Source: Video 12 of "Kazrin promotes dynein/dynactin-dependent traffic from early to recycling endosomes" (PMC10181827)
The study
The authors made kazrin knock-out mouse embryonic fibroblasts (kazKO MEF) with CRISPR-Cas9, put back GFP, GFP-kazrin C or a truncated GFP-kazrin C by lentivirus, and examined endocytic traffic in these cells.

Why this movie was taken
It is one of a set of live movies comparing endosome motility between cell types. The cells here are kazKO MEF expressing low, near-physiological levels of full-length GFP-kazrin C. The white signal is Texas Red-transferrin, an internalized cargo loaded at 16 °C so that it accumulates in early endosomes; the GFP is not shown. Cells were imaged immediately after the shift to 37 °C, in medium with unlabelled transferrin. Four separate magnified fields are shown side by side, each 12.8 × 12.5 µm, with no labels, clock or scale bar. Each image is a maximum intensity Z projection from a spinning disk confocal, one every 3 s for about 90 s (about 30 distinct frames). The position of the nucleus and cell edge is not marked.

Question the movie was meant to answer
How do the transferrin-loaded endosomes behave over time in these cells?

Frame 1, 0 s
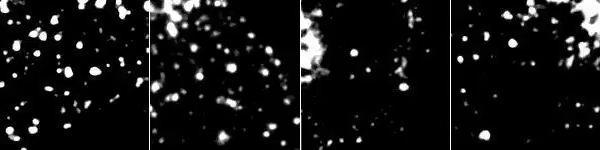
These fibroblasts take up iron-loaded transferrin on its receptor through clathrin-coated pits and deliver it to early endosomes. There, the receptor is sorted into tubules and recycled to the surface, either directly or through a recycling compartment near the nucleus. Early endosomes fuse, divide and travel on microtubules, with dynein pulling them toward the cell centre and kinesins pulling outward. Holding cells at 16 °C lets cargo enter early endosomes but slows its onward transport, so warming to 37 °C releases a loaded population into traffic. The experiment asks how these endosomes behave when kazrin C, a protein proposed to help them engage dynein, is restored to knock-out cells at near-physiological levels.

At release, transferrin occupies many separate endosomes of very different brightness, dispersed through the cytoplasm as expected for early endosomes. Three cells also hold dense, merged accumulations at one side of the field, probably crowded endosomes near the cell centre, although the nucleus is unmarked. In the close-up, one round endosome carries a faint extension that could be a sorting tubule or a small neighbour overlapping in projection. Saturation probably exaggerates the size of the brightest endosomes. Motility cannot be judged from this single time point.

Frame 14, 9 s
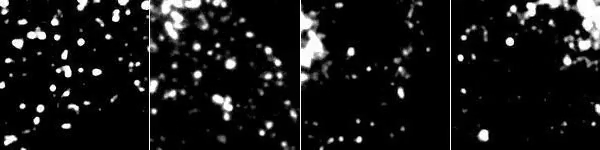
Within seconds of warming, the endosomes show two behaviours. Many barely leave their place, including the large isolated ones in the third and fourth cells, while others make short, fast moves. In the first cell, large endosomes shift by about 1 µm or more between frames, then some slow. Steps of that size suggest motor-driven runs on microtubules, broken by pauses, rather than diffusion. That cell has no visible central accumulation, so I cannot call these runs inward or outward.

Membranes also meet and change shape. Two small neighbours there become one larger, rounder endosome that persists to 9 s, probably by fusion, although overlap in projection could mimic it. Nearby, several faint endosomes gather into a curved, tube-like structure, and a large endosome elongates with a bridge to its neighbour, which could be tethering or a sorting tubule. The dense accumulations stay in place while their edges rearrange, so nine seconds is too short to show net clustering.

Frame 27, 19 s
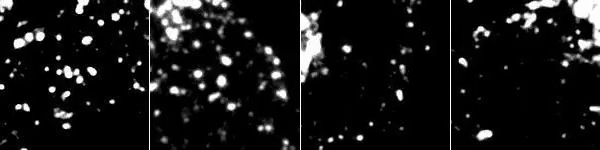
The endosomes keep switching between pausing and running, and at least one run now has a likely direction. In the fourth cell, the large round endosome I described as staying put sits still until 12 s, stretches toward the dense accumulation by 16 s, and has left its place by 19 s. It probably joined the membranes at the edge of that accumulation, a jump of nearly 2 µm in one interval. If the accumulation marks the cell centre, this fits dynein pulling it inward. The cell's other large endosome elongates but hardly moves.

In the second cell, two neighbours touch, form a two-lobed body and then round up into one endosome, as in fusion. Nearby, a cluster packs together, then a large endosome appears about 2 µm away and a smaller one stays behind, suggesting separation of tethered endosomes or fission. The first cell's curved structure breaks up and regroups, so it was probably a transient cluster rather than a stable tubule.

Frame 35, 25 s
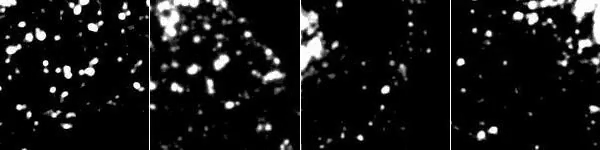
Contacts between endosomes dominate this interval, and several last. In the second cell, two large neighbours close a gap of about 1.5 µm, touch by 22 s and pack into a compact two-lobed body by 25 s. This is probably tethering that could lead to fusion, although they have not rounded up into one. Beside them, a small endosome disappears as its larger neighbour enlarges, suggesting fusion, with overlap in projection still possible. Two endosomes along that cell's outer row also join into one elongated body.

The reverse happens in the fourth cell: the elongated large endosome resolves into two round ones that stay apart, by fission or by separation of a tethered pair.

In the third cell, two isolated endosomes move toward the dense accumulation, by nearly 1 µm at first and then more slowly. The nearer one stretches along its path, as if pulled by motors. If the accumulation marks the cell centre, both moves fit dynein, but most endosomes elsewhere stay nearly in place.

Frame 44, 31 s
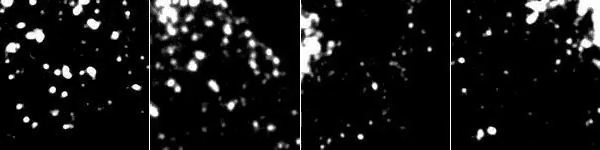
Endosomes now pair, move and come apart within seconds, so the contacts I described have different outcomes. In the second cell, the two-lobed body gives way to a single round endosome by 29 s, but this one has only about half the former area and transferrin signal. One lobe therefore more likely left, or slipped over the other in projection, than fused with it. The remaining endosome moves about 1 µm toward the dense accumulation and stops beside another. If that accumulation marks the cell centre, this is dynein-like inward transport.

The elongated body from that cell's outer row shifts inward by more than 1 µm and turns by 29 s, then resolves into a beaded string about 2.5 µm long at 31 s. Its parts were therefore probably tethered rather than fully fused, although motors stretching one endosome to fission would look similar. A nearby rod-shaped endosome only pivots in place.

In the third cell, the isolated large endosome continues toward the accumulation in short steps. In the fourth, endosomes bordering the accumulation merge with its edge in projection, while the separated pair stays put. Movement remains selective, with many endosomes nearly stationary.

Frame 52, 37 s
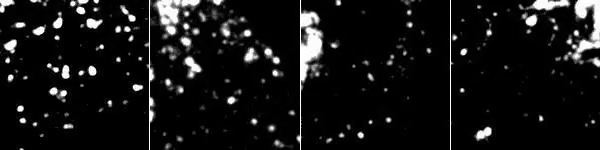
The endosomes keep switching between waiting, running and regrouping, and some that looked static now move. In the second cell, the rod-shaped endosome that had only pivoted rounds up at 34 s. By 37 s it has gone, and a third body has joined the neighbouring pair's position, best explained by a 2 µm run toward the accumulation. One of that pair probably moved about 1.5 µm the same way. If the accumulation marks the cell centre, both fit dynein-driven bursts, though identities are inferred across 3 s gaps. The outer beaded string packs into a compact cluster, favouring tethering over completed fission.

In the fourth cell, the separated pair touches again and stays together, while a lobe at the accumulation's edge detaches as a round endosome and then stops. Joining that edge is therefore reversible, so my earlier merging there need not have been fusion. Other endosomes along the same edge connect into strands. The third cell's isolated endosome keeps creeping inward, nearly 1 µm in 6 s.

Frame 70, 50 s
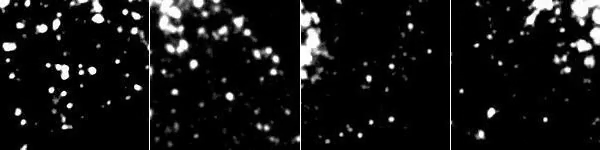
Contacts between endosomes now resolve in opposite ways. In the second cell, the three-body group splits by 41 s. One endosome probably shifts nearly 1 µm toward the accumulation, while the other two appear to round up into one, as in fusion. At 44 s that endosome carries two short, thin extensions, gone by 48 s. They could be brief recycling tubules, though faint neighbours would look similar.

In the fourth cell, the touching pair stretches at 44 s, is joined by a thin bridge at 48 s and is about 2 µm apart by 50 s. One partner runs toward the accumulation while the other stays near its place, which fits dynein pulling one endosome from a tethered partner if the accumulation marks the cell centre. The detached round endosome also rejoins the accumulation's edge.

The third cell's creeping endosome stops. It jitters by no more than about 0.4 µm per step and makes no further inward progress from 37 to 50 s, as if its motors had let go or were balanced. A smaller endosome nearer the accumulation stretches, fades and is lost after about 44 s, by joining the crowd or dimming below detection. Both cells' accumulations open into more distinct bodies, so central crowding remains dynamic, while many peripheral endosomes barely move.

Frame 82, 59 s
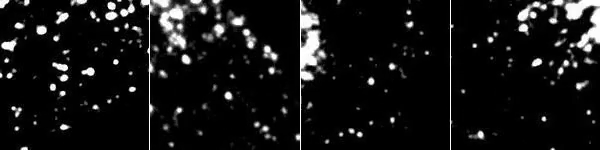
A large endosome in the fourth cell makes the clearest sustained run so far. The partner that left the pair by 50 s keeps heading toward the accumulation, covering nearly 6 µm in 9 s. Its steps vary from about 1 to 3 µm, with the fastest at the end, while the former partner hardly moves. A wider-field movie of this same cell places the accumulation at the border of one large central cluster of transferrin endosomes, so the run is inward. In other cell lines, dynein drives 85–98% of long inward moves by early endosomes (PMC3167862), so dynein is the likely motor here, although this movie does not report it.

The membranes it approaches are not a static sink. A large endosome at their edge gives way to smaller bodies by 53 s, a branched structure appears outside them at 56 s and compacts by 59 s, and a round endosome separates from a neighbouring strand. Fission, tubulation and loosening of tethered clusters could all contribute.

In the second cell, a peripheral endosome probably moves nearly 2 µm away from the accumulation by 56 s, then turns, so transport is not purely inward. Most of the third cell's endosomes stay nearly in place.

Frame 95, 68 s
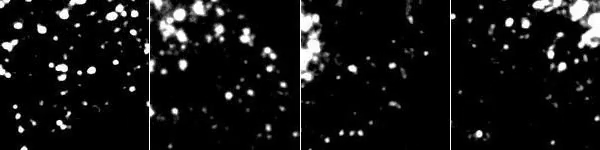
The fourth cell's endosomes now give the clearest fusion sequence so far. Two neighbours touch at 64 s, form one elongated body at 65 s and round into a single larger endosome by 68 s that carries about their combined transferrin signal, although full mixing of their membranes is unproven. Beside them, the fast runner probably advances nearly 2 µm more toward the accumulation by 64 s, then stalls just short of it. By 68 s a thin strand links it to another endosome, either a tubule or aligned small carriers. Farther along the edge, large endosomes combine, then separate by about 1.4 µm, so that contact was reversible.

In the third cell, the large endosome that crept inward until 37 s and then waited for about 25 s jumps about 1.5 µm toward the accumulation by 65 s, then slows, as if motors engaged only briefly. In the second, one endosome probably runs over 2 µm inward while another leaves the outer row in the opposite direction. Inward bursts remain common but not exclusive, and many endosomes still wait.

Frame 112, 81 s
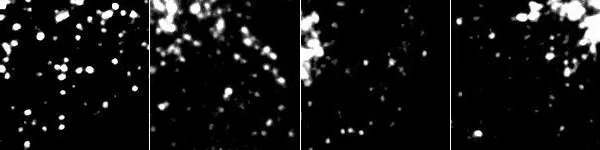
Inward transport and membrane remodelling now happen together near the accumulations. In the third cell, the endosome that jumped inward earlier moves nearly 1 µm farther by 73 s, where faint membrane links it to the accumulation, and is no longer separate at 76 s. It probably joined the crowd, with fusion unproven. In the fourth cell, two round endosomes touch at 76 s, separate by more than 1 µm at 78 s, then both probably reach the accumulation's edge by 81 s. If these accumulations mark the cell centre, both arrivals fit dynein.

In the second cell, a large endosome carries a faint extension toward the accumulation at 76 s, then gives way to a string of smaller bodies by 81 s. Tubulation and fission could explain this, as could inward movement into a cluster. The fourth cell's probable fusion product also stretches and resolves into smaller bodies, so fusion there may have been incomplete or followed by fission. Most of the first cell's endosomes barely move.

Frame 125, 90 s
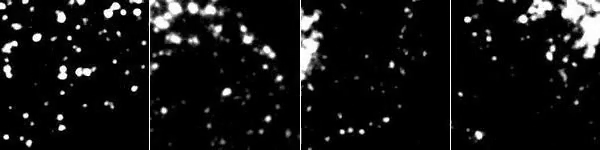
In the second cell, small endosomes consolidate beside the accumulation. Between 81 and 86 s, the loose string and network I described pack into fewer, larger bodies, the largest nearly 1 µm closer to the accumulation. Inward transport with tethering probably explains this. Some may fuse, but the bodies are lobed again at 90 s, with a faint bridge between the two largest, so mixing looks incomplete.

In the fourth cell, an endosome far from the accumulation jumps about 1 µm toward it by 87 s, then stops, while another elongates and fades into a thin streak by 90 s, perhaps a tubule. The accumulation's finger-like edge also retracts into blunter lobes. In the first cell, two neighbours close their gap and touch.

Over 90 s, these endosomes combine long pauses, reversible contacts and brief bursts in both directions. In the three cells with an accumulation, long steps toward it outnumber those away from it by only about three to two. This fits intermittent dynein engagement opposed by outward motors, but kazrin's contribution can be judged only against knock-out cells.

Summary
Transferrin receptors carry their cargo into early endosomes, which sort it for recycling while motors move them along microtubules. Warming releases the cargo held there at 16 °C. At 0 s, loaded endosomes are scattered through the cytoplasm, and three cells also hold dense accumulations. A wider-field movie of the fourth cell shows that its accumulation borders one large central cluster. Endosomes alternate long pauses with runs of one to several micrometres. In the fourth cell, one leaves a tethered partner by 50 s and covers nearly 6 µm inward by 59 s. In the third, one large endosome creeps about 3 µm inward (19–37 s), waits about 25 s, jumps 1.5 µm by 65 s and probably joins the accumulation by 76 s. Contacts lead to joining, separation (44–50 s, fourth cell) or loose packing (81–90 s, second cell). The clearest joining (64–68 s, fourth cell) conserves the signal of both partners, but the product stretches and looks two-lobed again within about 10 s, so complete fusion is not shown. In the second cell, the middle of the field loses most of its signal, chiefly between 31 and 46 s, while the rest of the field stays about as bright. Inward transport, recycling or loss from detection could contribute. The first cell shows no net clustering.

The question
Transferrin-loaded endosomes move intermittently: most wait, some make fast runs, and long steps toward the accumulations outnumber those away by about three to two. They also touch, join, stretch and separate. The clearest evidence is the fourth cell's run (50–59 s), with the third cell's stop-and-go journey (19–76 s) and the second cell's changed distribution in support.

The movie answers the descriptive question. Direction is secure for the fourth cell but inferred for the second and third, and 3 s gaps make some identities uncertain. Dynein is likely for long inward runs (PMC3167862) but is not reported here. Rescue by kazrin C is suggested at most. Among bright endosomes, steps above 0.6 µm make up 7–14% per field here, 6–7% in the GFP-only movie and 0–3% in the knock-out movie, which has lower resolution. With four selected fields each, this is not proof.

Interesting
1. Touching endosomes often separate, and one partner may run while the other stays (fourth cell, 44–59 s). Tethering may be reversible, with motors engaged on only one partner. I am fairly sure of the separation, less of the mechanism. Faster two-colour imaging of EEA1 and dynactin, with dynein inhibition, would test this.

2. Some peripheral endosomes stay in rows while others move inward (second cell's outer row; third cell's lower row, 37–90 s). They may be anchored to actin or lack active dynein. The rows are clear, the cause is a guess. Labelling actin and microtubules, then depolymerizing each, would separate these.

3. Thin bridges and extensions appear before some endosomes separate or break into smaller bodies (48 s, fourth cell; 76–81 s, second cell). They could be recycling tubules or motor-driven fission. My confidence is low because projection overlaps neighbours. Super-resolution imaging with a sorting-nexin marker, before and after motor inhibition, would help.

